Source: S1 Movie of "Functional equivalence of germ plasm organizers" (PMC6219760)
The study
The authors compare two proteins that organize germ plasm (the material that specifies germ cells), Bucky ball (Buc) of zebrafish and Oskar of Drosophila. One part asks about the physical state of Buc assemblies, by exposing oocytes and embryos to 1,6-hexanediol, an aliphatic solvent that dissolves some protein assemblies but not others.

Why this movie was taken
It is the untreated control for the hexanediol movies of oocytes. It is a confocal time-lapse of a living stage Ib oocyte from a female zebrafish carrying a Buc-GFP transgene, expressed under buc's own promoter. Green is Buc-GFP; the caption identifies the green structure as the Balbiani body, which harbours germ plasm in the oocyte. No other marker is shown. Single panel. The yellow clock, read as minutes:seconds, runs from 0 to 05:29.870, with 12 frames, so about 30 s apart if evenly spaced. This is only the first 5 min of a longer recording (S3 Movie). Scale bar 20 µm.

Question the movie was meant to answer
What do the shape, size, position and brightness of the Buc-GFP signal do over about 5 min without hexanediol?

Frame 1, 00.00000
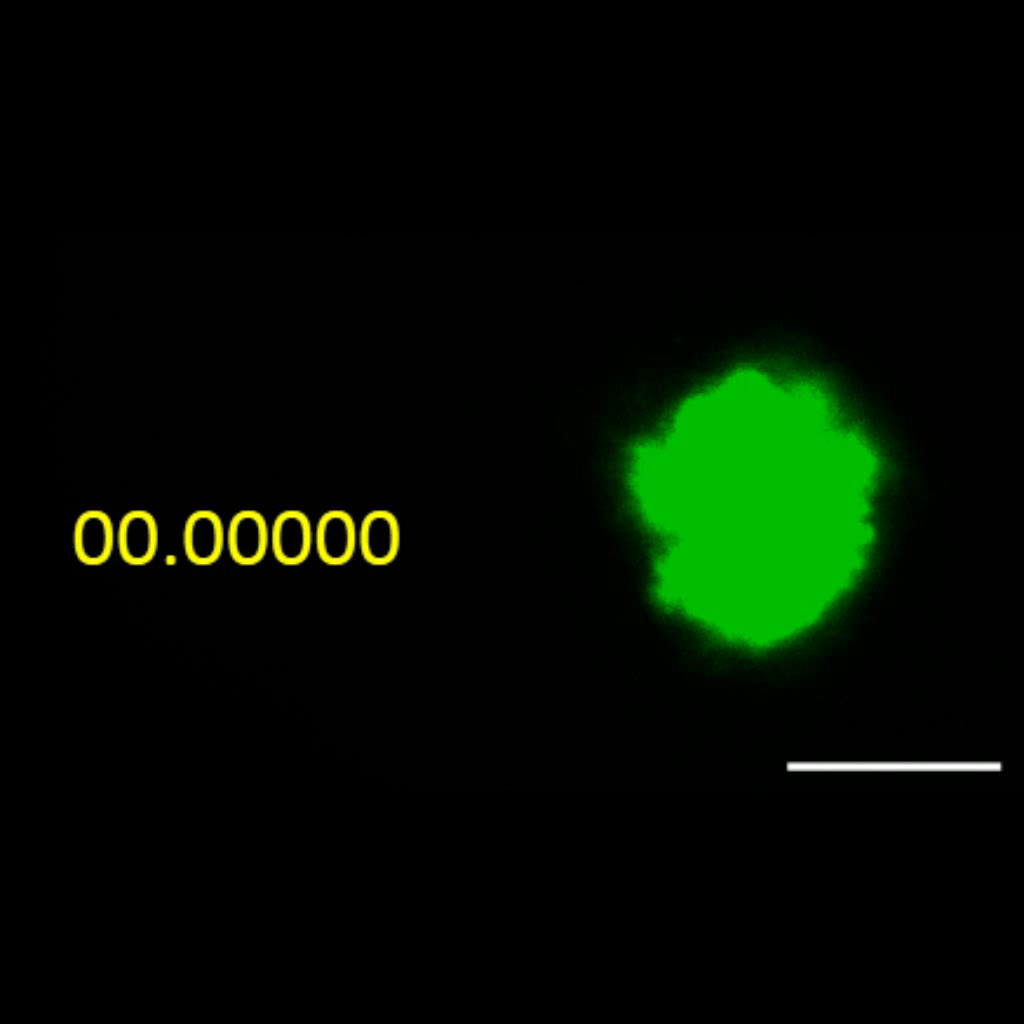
The oocyte has gathered its Buc into a single Balbiani body, the large, membrane-less aggregate that forms in early oocytes of zebrafish and many other animals. In zebrafish, other work shows that it collects mitochondria, ER and germ-plasm RNAs and proteins, lies between nucleus and cortex, and marks the future vegetal pole; without Buc it does not form. Buc probably builds it by self-association through its prion-like N-terminal region, as its frog relative Xvelo does, giving an amyloid-like network that holds the organelles and RNAs. Later in oogenesis the body disassembles at the vegetal cortex and releases its germ plasm.

Hexanediol disrupts weak hydrophobic contacts, so it tends to dissolve liquid-like condensates and spare more solid ones. This untreated oocyte sets the baseline for that test.

At the start, Buc-GFP is packed into one compact mass about 23 by 26 µm, with hardly any detectable in the surrounding cytoplasm. Its lobed, notched margin, with a thin dim fringe, is not the smooth outline surface tension would give a simple liquid drop, though shape alone cannot settle its physical state. The interior signal is saturated, so internal structure and modest changes in Buc concentration would be hidden. The unlabelled nucleus and cortex cannot be placed.

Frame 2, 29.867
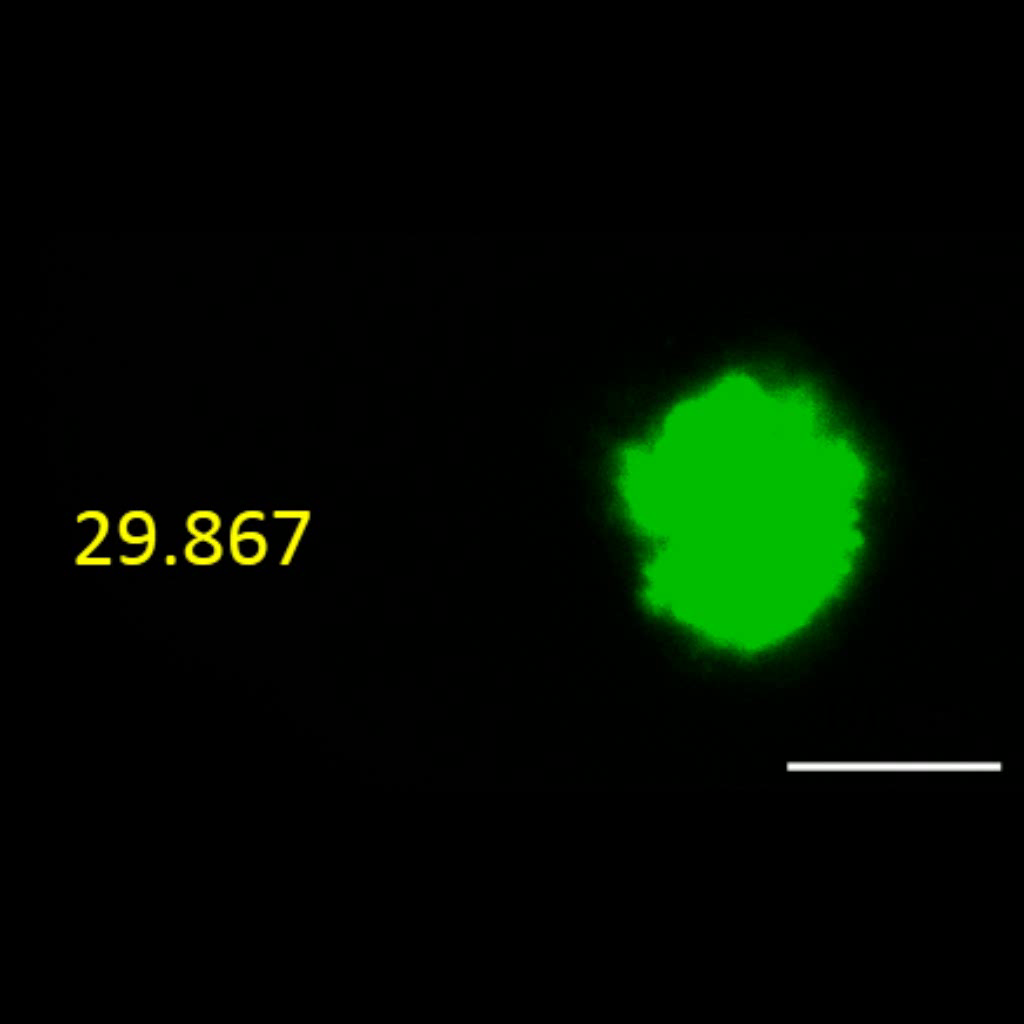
The Balbiani body holds together as one unit over these 30 s: its Buc does not spread into the cytoplasm. The same lobes and the same side notch can be matched one for one, and overall size is unchanged within error. A low-viscosity liquid drop would be expected to round off such small bumps within seconds, so their persistence fits a stiff or very viscous Buc network, though 30 s is too short to exclude slow flow. Buc molecules could still be exchanging with the cytoplasm, since an unchanged outline does not report on turnover.

The whole body has shifted by a little over 1 µm, mostly toward its notched side. This is probably movement of the loose oocyte or the stage rather than transport toward the cortex, but with no visible nucleus or cell edge, movement within the cell cannot be ruled out. At the same time the dim shoulder and the margin below the lower lobe, on opposite sides of the body, lose roughly 5% of their Buc-GFP signal. Paired losses that come with a jump of the whole body most likely mean a slightly different slice, although a little local loss of Buc is possible.

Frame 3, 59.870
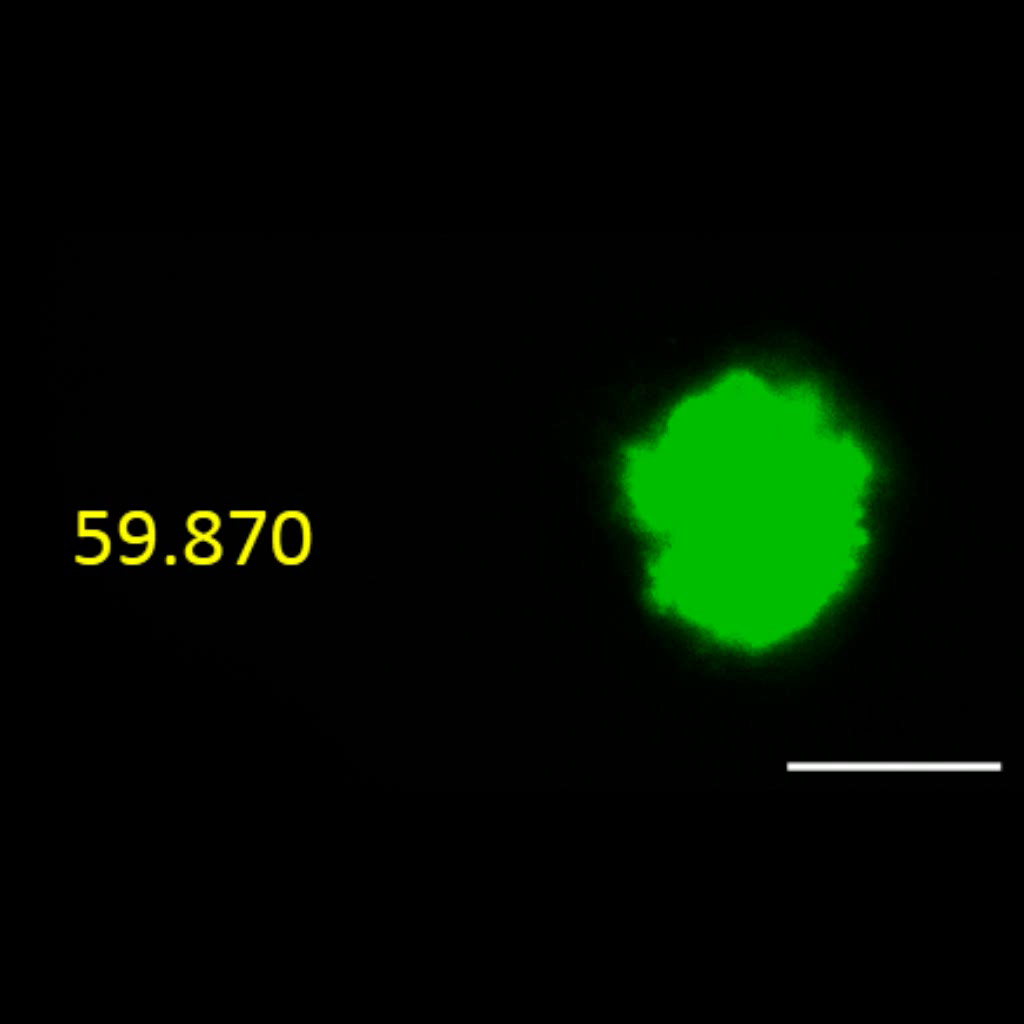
The Balbiani body stays assembled and keeps its shape through the first minute, as expected if the Buc network holds its contents firmly on this time scale. The side notch and main lobes are still recognisable, overall size is the same within error, and no Buc-GFP haze builds up in the surrounding cytoplasm, so there is no sign of net dissolution. Saturation could still hide a modest loss from the interior.

The body has moved back by roughly 0.5 µm, away from its notched side, with both flanks shifting together, so it is being carried as a unit rather than spreading or contracting. This undoes about half of the previous shift. Such a reversal fits small movements of the oocyte or stage better than directed transport within the cell. The dim shoulder has not changed further, so the loss of signal there was not the start of progressive release of Buc.

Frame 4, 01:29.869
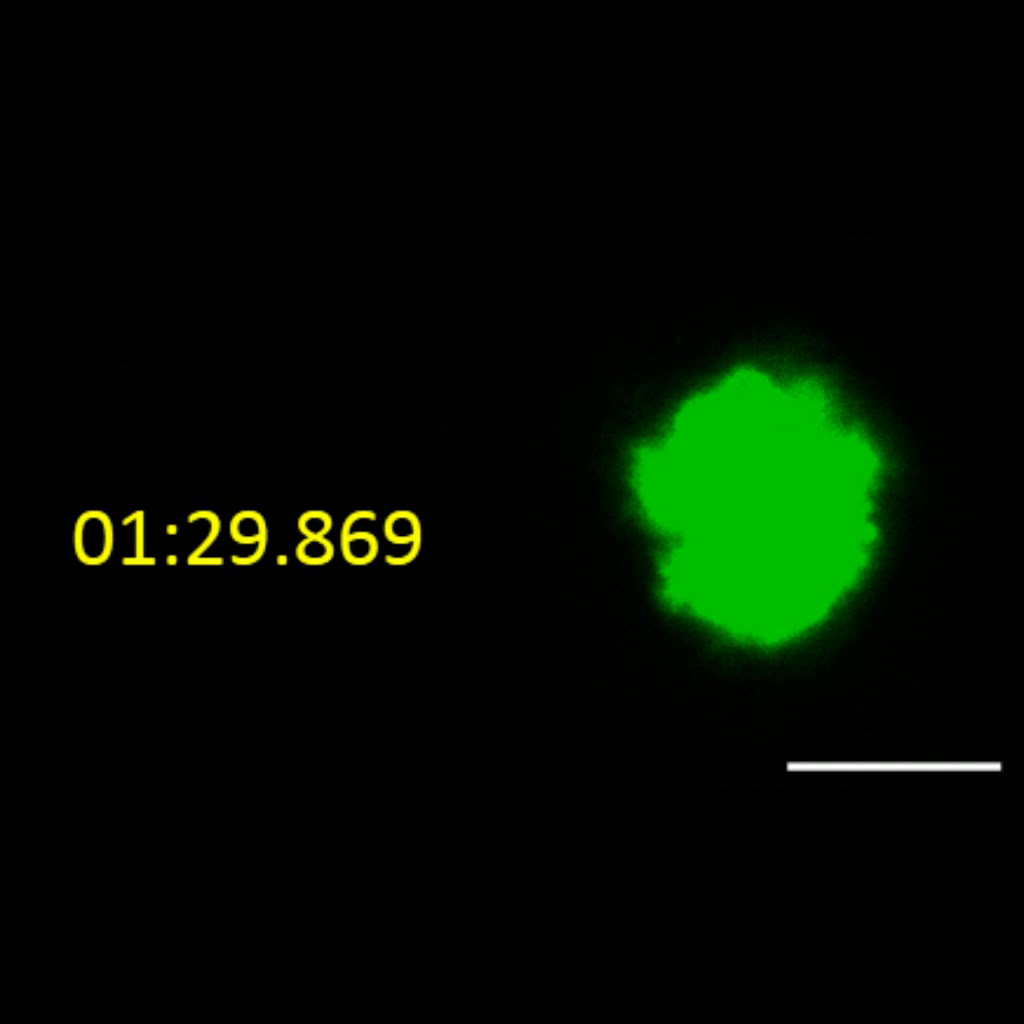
The Balbiani body remains one coherent mass at 90 s, still carrying the notch and lobes it had at the start. Surface tension has therefore not visibly smoothed it over a minute and a half, which strengthens the case for a stiff or very viscous Buc network over a runny drop. A slowly relaxing, gel-like material would look the same over this time. Its width and height are unchanged within error, and no Buc-GFP haze appears around it, so the oocyte shows no net release of Buc.

The body has moved about another 1 µm away from its notched side, passing its starting position. The lower end has travelled about 1.3 µm and the top about 0.6 µm, so the body has also turned by roughly 1.5° without internal flow being needed. Rolling of the oocyte or the body would do this. The overall back-and-forth path fits movement of the sample, but without a nucleus or cortex as reference it does not exclude movement inside the cell.

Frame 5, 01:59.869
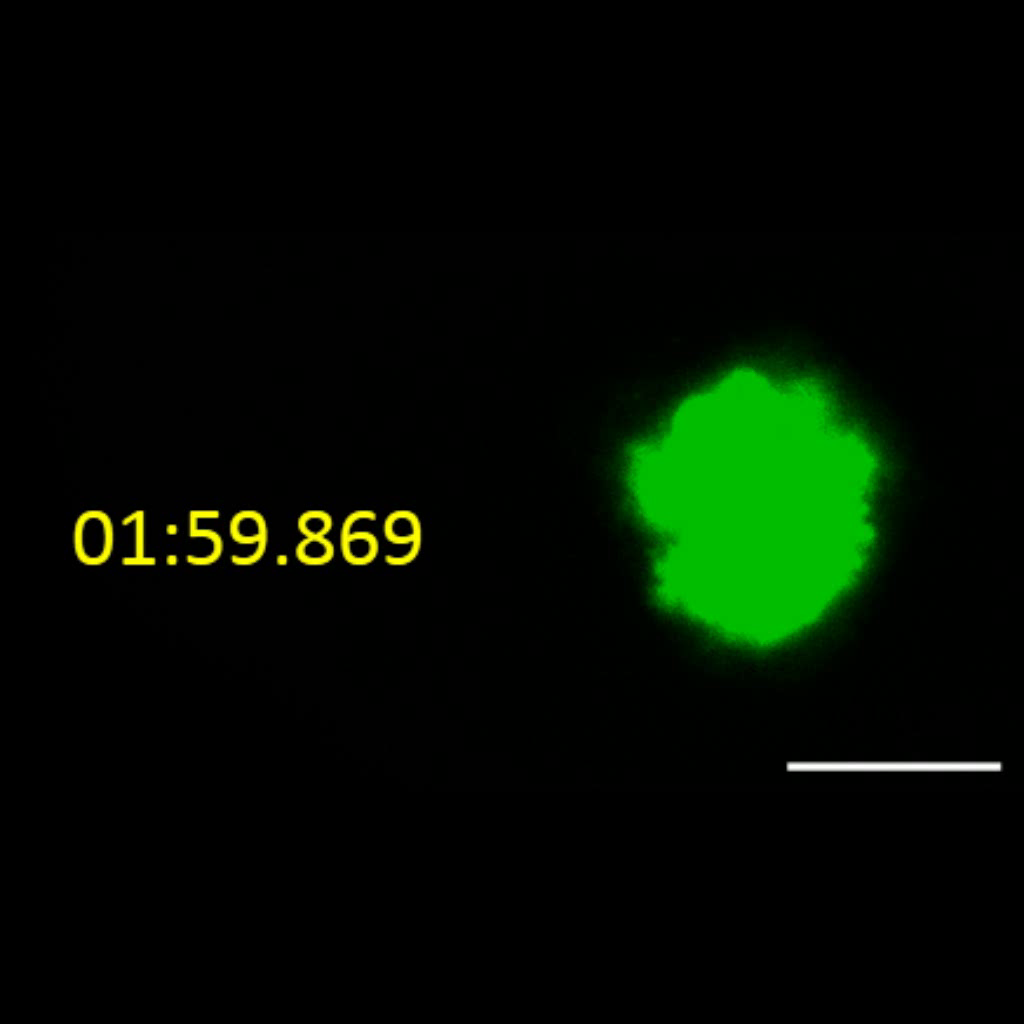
The Balbiani body keeps its architecture through two minutes while turning slightly, so its Buc network moves almost as one piece. The end nearest the scale bar has shifted toward the notched side by about 0.6 µm and the opposite end by only about 0.2 µm. The notched flank has edged away from that lower end and the opposite flank slightly toward it. This pattern fits a turn of about 1° plus a little drift, and both run opposite to the previous interval, undoing part of it. The body is therefore rocking rather than turning steadily. Small rolling movements of the whole oocyte probably cause it, though rotation inside the cell cannot be excluded without a nucleus or cortex in view.

The notch, the lobes and even a bump about 1 µm across on the far flank persist, so surface tension still has not visibly smoothed the body. The dim shoulder is unchanged, and the surrounding cytoplasm still shows no build-up of Buc-GFP.

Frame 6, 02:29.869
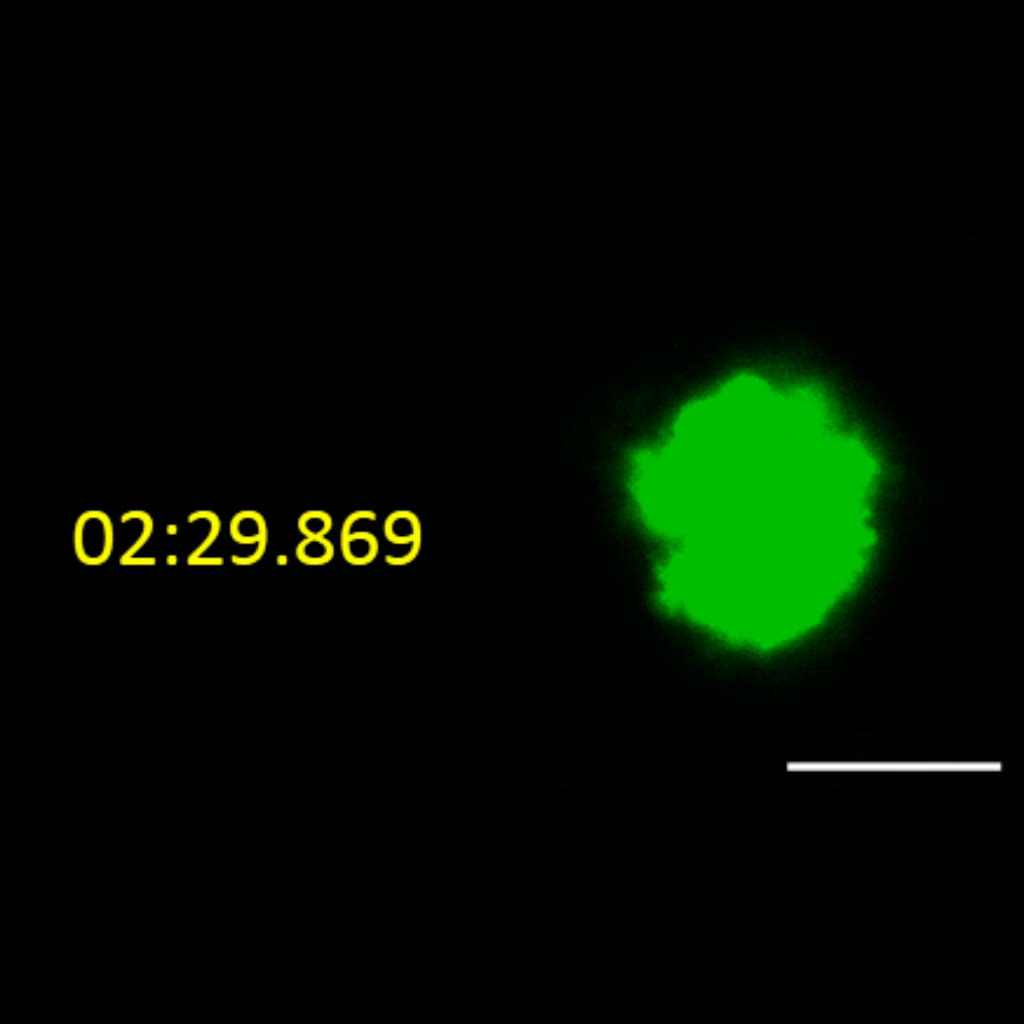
The Balbiani body stays intact at two and a half minutes. Its Buc network has moved about 0.4–0.5 µm toward the end nearest the scale bar, with a smaller sideways shift. Both ends travel by similar amounts, so length is conserved and this interval is mostly translation, with little of the turning seen just before. The change of direction fits drift or settling of the oocyte better than steady transport toward the cortex, though the cortex is still not visible.

The side notch and main lobes persist. The roughly 1 µm bump on the far flank stands out slightly more, and a small cleft beside the lower lobe looks sharper. Surface tension should blunt such features, so their persistence again argues against a runny drop. The sharpening itself is probably a slightly different slice of a rough surface coming into focus, although small local rearrangements of Buc are possible. The surrounding cytoplasm gains no visible Buc-GFP, so there is still no sign of net release.

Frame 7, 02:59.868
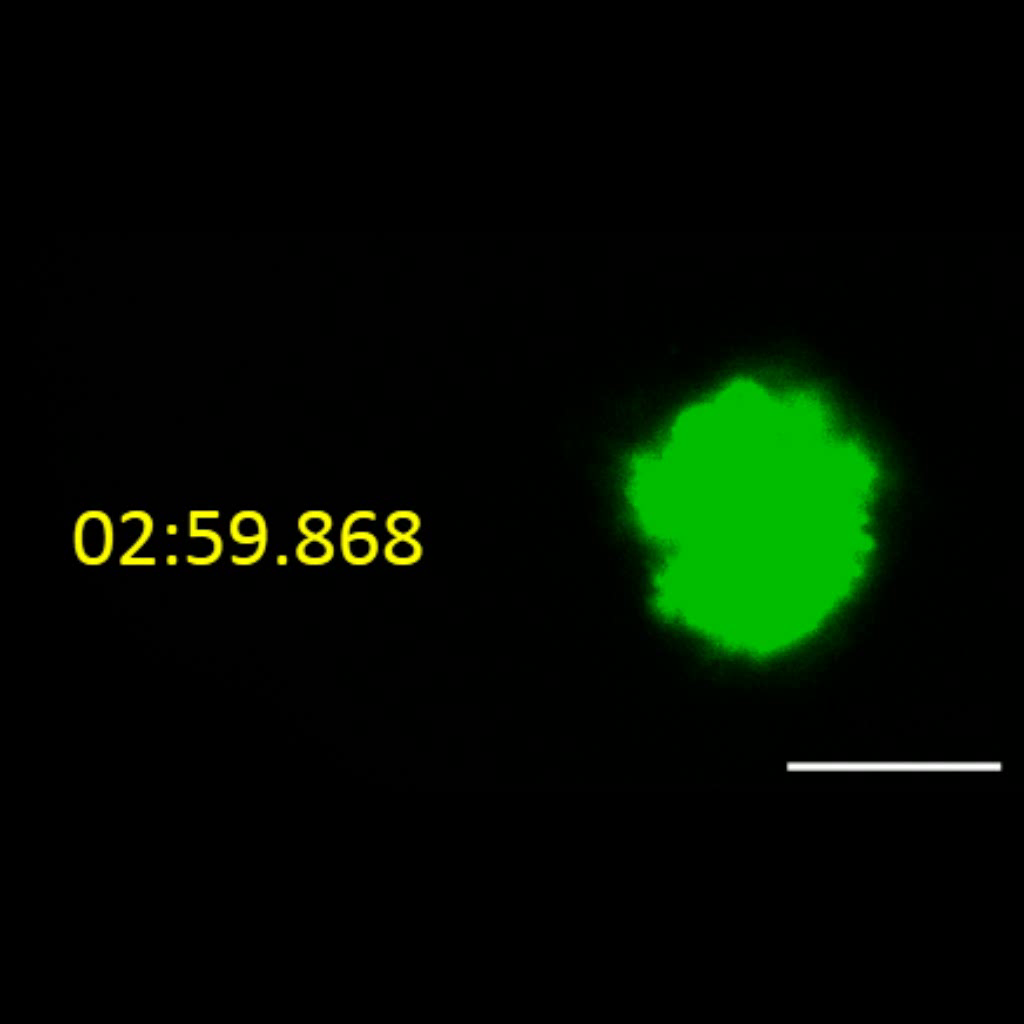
The Balbiani body stays whole at three minutes and is still being carried as a unit. Its two ends have both moved about 0.5–0.6 µm toward the scale-bar end, with a smaller sideways shift, so length is conserved within error. This is the second interval in a row with mainly that motion. Sample drift or settling still seems likeliest, but the persistence slightly weakens my earlier argument from a change of direction.

The Buc network keeps its side notch and main lobes, again with no visible rounding. Its finest margin detail does change a little: the small cleft beside the lower lobe, sharper at 02:30, is now shallower, while the far flank gains a trace of signal and its roughly 1 µm bump stays as prominent as before. Small changes of this kind without general smoothing probably reflect a slightly different slice of a rough surface, though local Buc rearrangement remains possible. The surrounding cytoplasm shows no gain of Buc-GFP.

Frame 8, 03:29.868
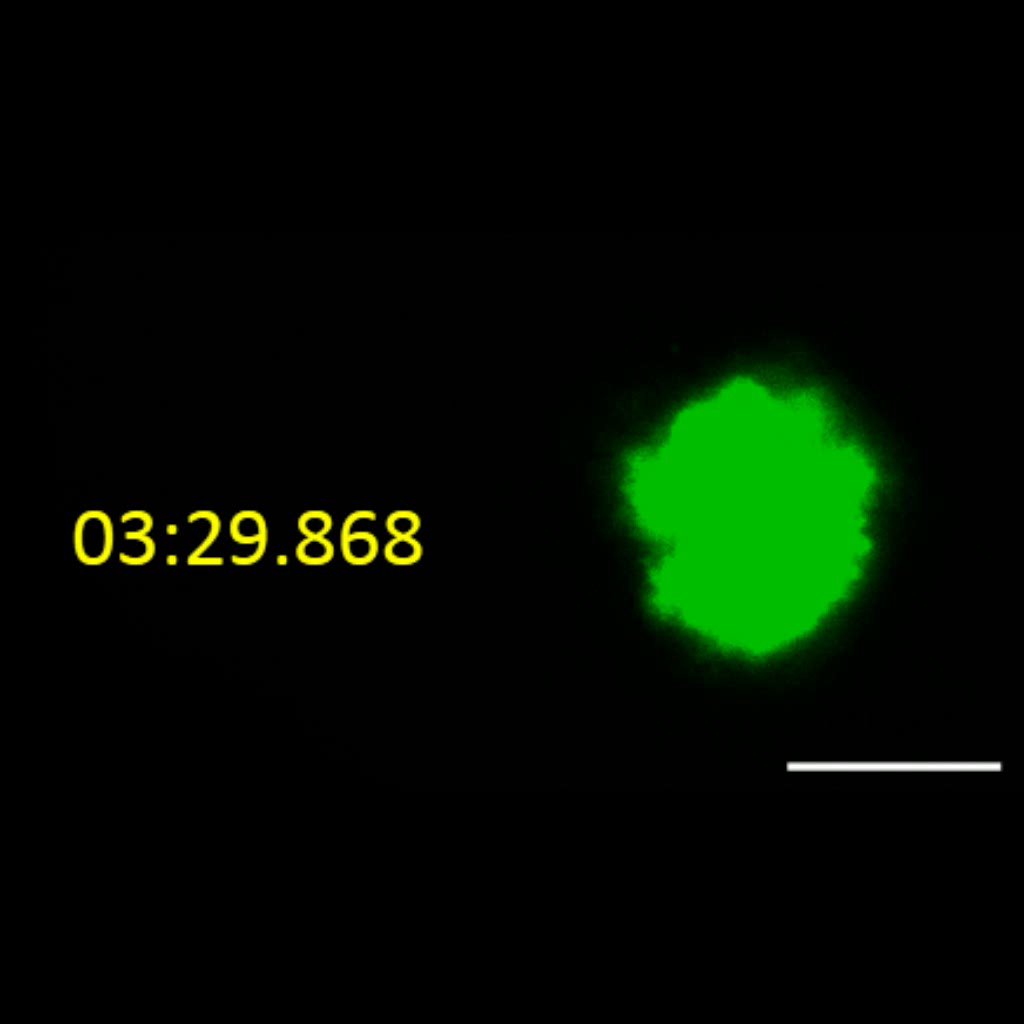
The Balbiani body stays assembled at three and a half minutes, and its recent movement toward the scale-bar end has stopped. Both ends lie within about 0.1 µm of their previous level, so steady transport along that line now looks less likely. The lower tip has shifted about 0.5 µm toward the notched flank while the top has barely moved, which fits another turn of about 1° in the same sense as at two minutes, probably the whole oocyte rolling.

The Buc network still does not round up. Its side notch stays about 3 µm deep and looks slightly narrower toward its tip, whereas surface tension would make it shallower and more open. The dim shoulder and the fringe beside the notched flank keep their Buc-GFP signal within error. The small change in the notch could come with the turn, as a slightly different slice, or from minor local Buc rearrangement. The surrounding cytoplasm shows no general gain of Buc-GFP.

